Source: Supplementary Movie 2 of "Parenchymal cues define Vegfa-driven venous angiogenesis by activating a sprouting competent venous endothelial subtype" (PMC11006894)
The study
The authors image trunk blood vessels in living zebrafish embryos, comparing wild type with mutants that have excess Vegfa signalling (such as flt1-/-), and ask how endothelial cells of veins respond to signals from the surrounding tissue, including the spinal cord.

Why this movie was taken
It is the wild-type reference for endothelial cell behaviour in a venous intersegmental vessel, to be compared with a matching movie of a flt1-/- mutant. The embryo is Tg(kdrl:Hsa.HRAS-mCherry; fli1:nEGFP), untreated. kdrl:HRAS-mCherry outlines the blood vessels (shown in grey); fli1:nEGFP marks endothelial nuclei (green). Cyan, magenta and red arrowheads each point to an individual venous endothelial nucleus. Single panel, confocal time-lapse, 3 frames per hour, from 55 to 73 hours post fertilization (hpf); the time is printed at lower left. Scale bar 20 µm.

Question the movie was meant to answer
What do individual endothelial cells in a wild-type venous intersegmental vessel do over this period, and do their positions change?

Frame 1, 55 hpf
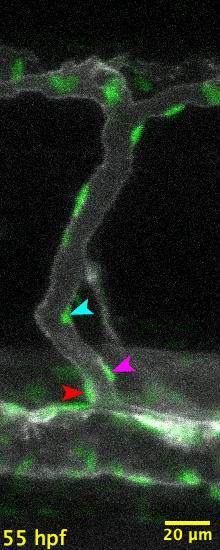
A venous intersegmental vessel drains blood from the dorsal longitudinal vessel, beside the spinal cord, down to the posterior cardinal vein. Its wall is a single layer of endothelial cells: HRAS-mCherry outlines their membranes and nEGFP marks each nucleus. In zebrafish generally, such a vessel arises when a sprout from the vein joins an existing intersegmental vessel of aortic origin, whose aortic link then regresses. Vein-derived cells can therefore share the wall with cells of the original sprout. Spinal cord tissue supplies Vegfa, and Flt1 normally limits it by acting as a decoy receptor. This wild-type embryo shows how venous cells behave with that restraint intact.

At 55 hpf the vessel is already a continuous, wide tube joined at both ends, so it is probably carrying blood, though flow itself is not visible. A thin strand still runs from its lower half toward the dorsal aorta, probably the shrinking aortic link. The red- and magenta-marked cells sit at the base near the vein, and the cyan-marked cell lies slightly higher, at the bend. Other nuclei are spaced along the upper wall, flattened and elongated along the vessel. No ectopic sprout leaves the trunk of the vessel. One frame cannot show whether the marked cells are moving. If they are, flow down to the vein would make dorsal movement migration against flow.

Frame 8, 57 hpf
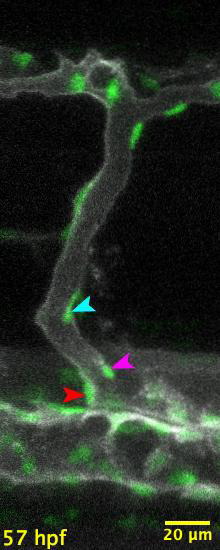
The vessel is pruning its remaining aortic link while the cells at its base stay put. The strand toward the dorsal aorta was continuous through the 55 hpf frames. At about 56 hpf it broke, bright membrane clumps appeared along its path, and only scattered specks remain at 57 hpf. Known pruning involves lumen loss followed by cell retraction; the clumps fit retraction or fragmentation, which this view cannot separate. The vessel now seems to connect only to the vein, although its wall may still hold cells of the original aortic sprout, which these markers cannot tell from vein-derived ones.

The red- and magenta-marked nuclei remain at the base and the cyan-marked one at the bend, merely looking longer, so there is no clear net migration in two hours. In the upper trunk, one nucleus has just lost half its nEGFP peak brightness and spread along the wall, as when a nuclear envelope opens before division.

A faint, nEGFP-positive process now meets the mid-trunk, probably a parachordal lymphatic progenitor at the horizontal myoseptum, though a sprout is possible. Dorsally, the longitudinal vessel forms a small ring with short spikes, suggesting local remodelling. Near the vein roof, rounded cells carrying both markers appear, possibly blood progenitors leaving the aortic floor.

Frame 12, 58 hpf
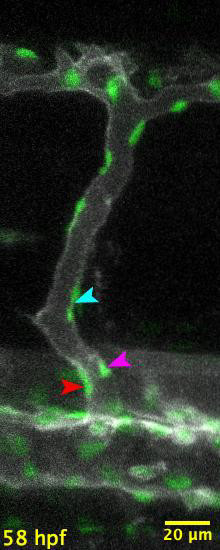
One endothelial cell in the upper trunk divides. Its nEGFP, already down to about half its peak brightness at 57 hpf, stays dim and spread for another 20 minutes while the membrane turns rough and swollen along the wall. That fits a nuclear envelope opening and the marker leaking into the rounded cell; neighbouring nuclei keep their brightness, and overlapping cells sliding apart would not do this. Two bright nuclei then re-form and by 58 hpf lie over 20 µm apart, the upper one spaced dorsally. The tube stays open and even in width, as expected if a dividing cell keeps its junctions with its neighbours. In other venous intersegmental vessels, some venous cells divide while they replace arterial ones (PMC6294260), but this cell's origin is not shown.

The red-marked nucleus creeps dorsally from the vein, about 3-4 µm. The cyan-marked one shifts less clearly and the magenta one hardly at all. This may be the start of migration against flow.

The myoseptal process has withdrawn from the trunk, arguing against a sprout from this vessel and favouring a separate, probably lymphatic progenitor cell. The bend extends a short filopodium-like spike. Inside the vein, a membrane-marked cell changes place and shape, probably a blood-lineage cell.

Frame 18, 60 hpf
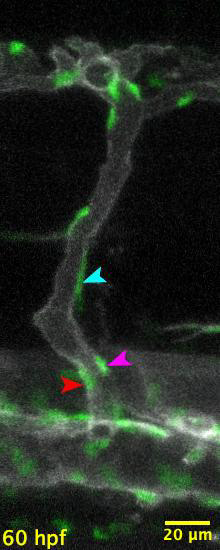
Endothelial cells of the upper trunk are now moving dorsally, against the expected flow, but not all together. Two nuclei on opposite walls each climb roughly 20 µm. One, the upper daughter of the recent division, rises mostly before 60 hpf, then slows below the dorsal junction; the other rounds that junction into the longitudinal vessel. The next nucleus down stays almost still, so a long nucleus-free stretch opens between them while the tube stays continuous. The cells are therefore probably sliding along their junctions, not being carried by tissue growth, since the bend and dorsal vessel hold position. In other venous intersegmental vessels, the original sprout cells move up into the dorsal vessel as vein-derived cells replace them (PMC6294260), so these leaders may be that older population; no marker here shows their origin.

The cyan-marked nucleus also advances, about 7-9 µm, and lengthens along the wall. The magenta one barely moves, and the red one only wavers in place, so its earlier creep was not sustained migration.

The bend retracts its spike. The myoseptal process reaches the trunk again, suggesting repeated probing by a neighbouring, possibly lymphatic, cell. Inside the vein, a double-positive cell keeps changing shape and a membrane-bright fragment briefly appears, perhaps shed by it.

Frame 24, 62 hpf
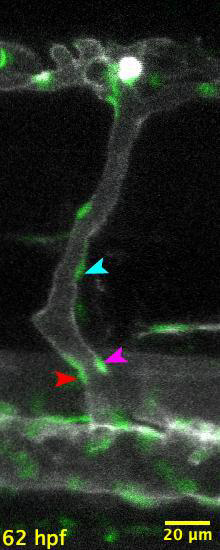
The cyan-marked cell is separating from a second nucleus: its long nEGFP signal thins in the middle from about 61 to 62 hpf and resolves into an upper nucleus, which the arrowhead follows, and a fainter one nearer the bend. Two overlapping neighbours sliding apart fit best, because the signal never dims and spreads and the membrane never roughens, as they did in the cell that divided in the upper trunk at 57 hpf. Its earlier lengthening may have been the start of this separation, and little of the shift is clear migration until the end of the interval, when the upper edge stretches several micrometres dorsally.

The red-marked nucleus edges dorsally by about 4-5 µm, while the magenta one stays put. The uppermost trunk nucleus climbs roughly 5 µm into the dorsal junction, leaving a longer nucleus-free wall; the trunk there looks smoother and slightly narrower.

An intensely bright, roughly 12 µm body appears at the junction within 20 minutes of 60 hpf and rounds up, perhaps a dying cell, a debris-filled macrophage or an autofluorescent pigment cell. Near the bend, a separate nEGFP-positive cell extends about 10 µm toward the vessel without reaching it.

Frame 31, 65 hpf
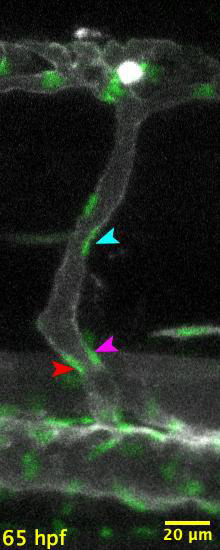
The cyan-marked venous cell has now clearly migrated dorsally, against the expected flow. Its nucleus climbs about 10 µm in two steps, early and again around 64 hpf, and then almost stops opposite the next nucleus up, which lengthens and edges about 3 µm dorsally. The fainter nucleus goes the opposite way, about 12 µm down toward the magenta one. It sits slightly outside the membrane line, so it may lie at another depth or belong to a perivascular cell; only if it is a venous cell would it show that the wall does not obey a single dorsal cue.

The magenta- and red-marked nuclei each advance only about 4-6 µm and remain at the base. The uppermost nucleus gathers into the dorsal junction, leaving roughly 40 µm of open wall without visible nuclei, presumably covered by thin, stretched cells.

The bright body at the junction stays round and in place for three hours, which makes a roaming macrophage less likely. The separate cell near the bend draws its tip back about 5 µm, so no connection forms.

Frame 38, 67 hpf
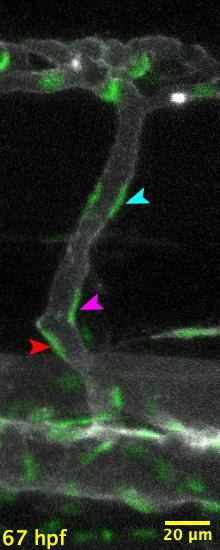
Endothelial cells are now moving dorsally together, against the expected flow, and each at its own pace. The cyan-marked nucleus climbs steadily, nearly 25 µm, drawing level with the next nucleus up on the opposite wall, which advances only about 4 µm. The magenta-marked cell covers a similar distance mostly in the first hour, then stalls inside the bend; the red one slides about 14 µm up its wall, also mainly early. The bend and vein roof hold position, so the cells are probably crawling along a stationary tube, exchanging junctions with neighbours.

From about 66 hpf another nucleus rises from the vein roof into the vessel base, suggesting the vein is supplying cells behind the leaders.

The faint nucleus beside the wall stays put as the magenta cell passes, so it is probably outside the endothelium.

The bright body vanishes from the junction within 20 minutes at 67 hpf, arguing against a fixed pigment cell and favouring a mobile cell or cleared debris. A second bright body, about half as wide, had already appeared in the longitudinal vessel while the first was still in place, so it is not simply the first one relocated, though it could be a piece of it.

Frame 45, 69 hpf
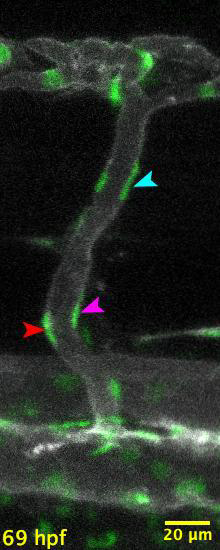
The venous wall is still shifting cells dorsally, against the expected flow, but more slowly and unevenly. The cyan-marked nucleus leads, climbing about 10 µm, roughly half its earlier pace. The red-marked nucleus advances about 6-7 µm and rounds the bend. As it arrives the sharp corner becomes a smooth curve, mostly between 68 and 69 hpf, so the moving cell may be relaxing the wall there, although changed lumen pressure could do the same. The magenta-marked nucleus only wavers, and the nucleus at the base rises just 3-4 µm.

Opposite the cyan-marked cell, one long nEGFP signal resolves into an upper nucleus edging dorsally and a fainter one below. Without visible rounding, overlapping neighbours sliding apart fit better than division.

At the myoseptum, a thin extension continues tens of micrometres beyond the far side of the trunk around 67-68 hpf, then fades by 69 hpf. The neighbouring cell, possibly a lymphatic progenitor, therefore seems to reach past the vessel before pulling back, more like a passer-by than a sprout of it. The separate cell near the bend withdraws its tip by about 10 µm, still unconnected.

The small bright body in the longitudinal vessel shifts to just beside the junction and is gone by 68 hpf, favouring a mobile cell or fragment.

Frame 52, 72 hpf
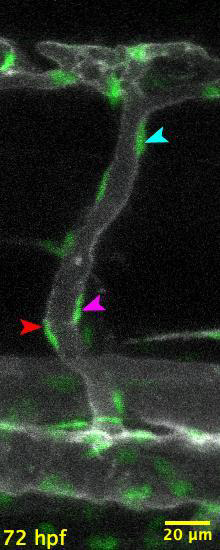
The cyan-marked venous cell is breaking away from its neighbours, heading dorsally against the expected flow. Its nucleus pauses until about 70 hpf, then climbs in bursts, gaining nearly 20 µm overall to sit just below the dorsal junction. The nucleus opposite lengthens but holds position, so growth or stretching of the tube cannot explain the climb; active crawling along the wall fits better.

The other cells have lost their momentum. The red- and magenta-marked nuclei stay at the bend, within about 3 µm of where they were, and the nucleus in the vessel base slips back some 4-5 µm toward the vein, mostly near the end. That weakens my idea of a steady supply from the vein.

At mid-trunk, the fainter nucleus slides about 8 µm ventrally while the myoseptal process advances to meet it. This nucleus may belong to the wall or to a cell on its outside, so contact is possible but a shared lumen is not shown.

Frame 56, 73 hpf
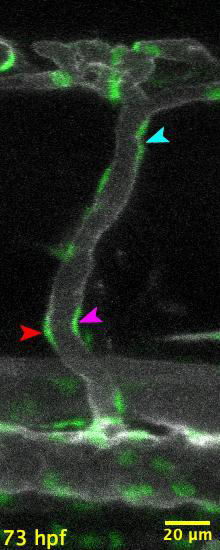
The venous cells' dorsal advance has stalled, and its leader now appears to divide. The cyan-marked nucleus stops just below the dorsal junction; then its nEGFP drops to nearly half its peak brightness and spreads along the wall while the membrane there brightens, and by 73 hpf two bright nuclei lie end to end at the arrowhead. Nuclei nearby keep their brightness. This repeats what the upper-trunk cell did when it divided at 57-58 hpf, so division fits better than flattening or overlapping nuclei, although the film ends before the daughters separate.

The magenta-marked nucleus slides about 6 µm toward the vein around the inside of the bend, while the red-marked nucleus and the one at the base barely move. On the opposite wall, a fainter nucleus appears below the long one. In the dorsal vessel one nEGFP patch dims and resolves into two, possibly another division. The myoseptal process shortens against the trunk but stays in contact.

Over 18 hours, endothelial cells have therefore changed places along a wild-type tube that stayed continuous. The cyan-marked cell went from bend to dorsal junction, the other two only from base to bend. No lasting sprout left the trunk, consistent with Flt1 restraining Vegfa, though only the mutant movie can test that.

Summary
This intersegmental vein drains the dorsal longitudinal vessel into the posterior cardinal vein through a single-layered endothelial tube. Between 55 and 57 hpf it lost the thin strand toward the dorsal aorta, probably its remaining arterial link. Its cells then rearranged while the tube stayed continuous. An upper-trunk cell divided at 57-58 hpf, and from 58 to 62 hpf upper-trunk nuclei moved into or near the dorsal junction, leaving a long nucleus-free wall by 65 hpf. The cyan-marked cell advanced modestly at first, then climbed clearly from 62 hpf, fastest at 65-67 hpf, reached just below the junction by about 72 hpf and there appears to divide by 73 hpf. The red- and magenta-marked cells moved mainly at 65-69 hpf and settled at the bend, while another nucleus entered the base. By 73 hpf the advance had stalled. The cells were probably crawling along the wall and exchanging junctions, against the expected flow, although flow was not visible. Other nuclei that separated, including the pair at 61-62 hpf, lacked the dimming and membrane swelling of these divisions and were more likely overlapping neighbours.

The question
Their positions do change: wild-type venous endothelial cells migrate dorsally within the existing vessel, unevenly and with pauses and small reversals. From 55 to 73 hpf the cyan-marked nucleus travels about 85 µm, from bend to dorsal junction. The red- and magenta-marked nuclei travel roughly 30 and 25 µm, from base to bend. The 58, 65, 69 and 73 hpf frames show the sequence, including cyan passing the nucleus opposite. No lasting sprout leaves the trunk. The movie answers the question clearly for these cells, apart from some identity uncertainty when cyan's signal separated at 61-62 hpf. It cannot show what guides them, or whether Flt1 matters; that needs the mutant.

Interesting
Upper-trunk nuclei leave before the cyan-marked cell climbs into the space. In other embryos, flow drives vein-derived cells upstream while the vessel's original cells move into the dorsal vessel (PMC6294260), so the early leavers may be those original cells. The order is clear here, the origin and cause a guess. An arterial-venous reporter, and stopping flow with junctions labelled, would test it.

The leading cell appears to divide only after it stops below the junction, whereas the upper-trunk cell divided before its upper daughter climbed. Division may add cells at the dorsal end once migration ends. The two divisions are fairly secure, the link to stopping rests on one cell. A cell-cycle reporter and longer filming would test it.

The sharp bend becomes a smooth curve as the red-marked cell rounds it, mostly at 68-69 hpf. Arriving cells may remodel wall tension, or lumen pressure may have changed. The timing is visible in one vessel; causality is uncertain. A junctional tension reporter and ablation of the approaching cell would test it.

An nEGFP-positive process at the myoseptum repeatedly reaches the trunk, briefly extends past it around 67-68 hpf, and lies against a fainter nucleus by 73 hpf. It may be a lymphatic progenitor exploring the vein. Repeated contact is fairly secure, identity only moderately so. A prox1a or lyve1b reporter, three-dimensional imaging and angiography would show its identity and whether lumens connect.

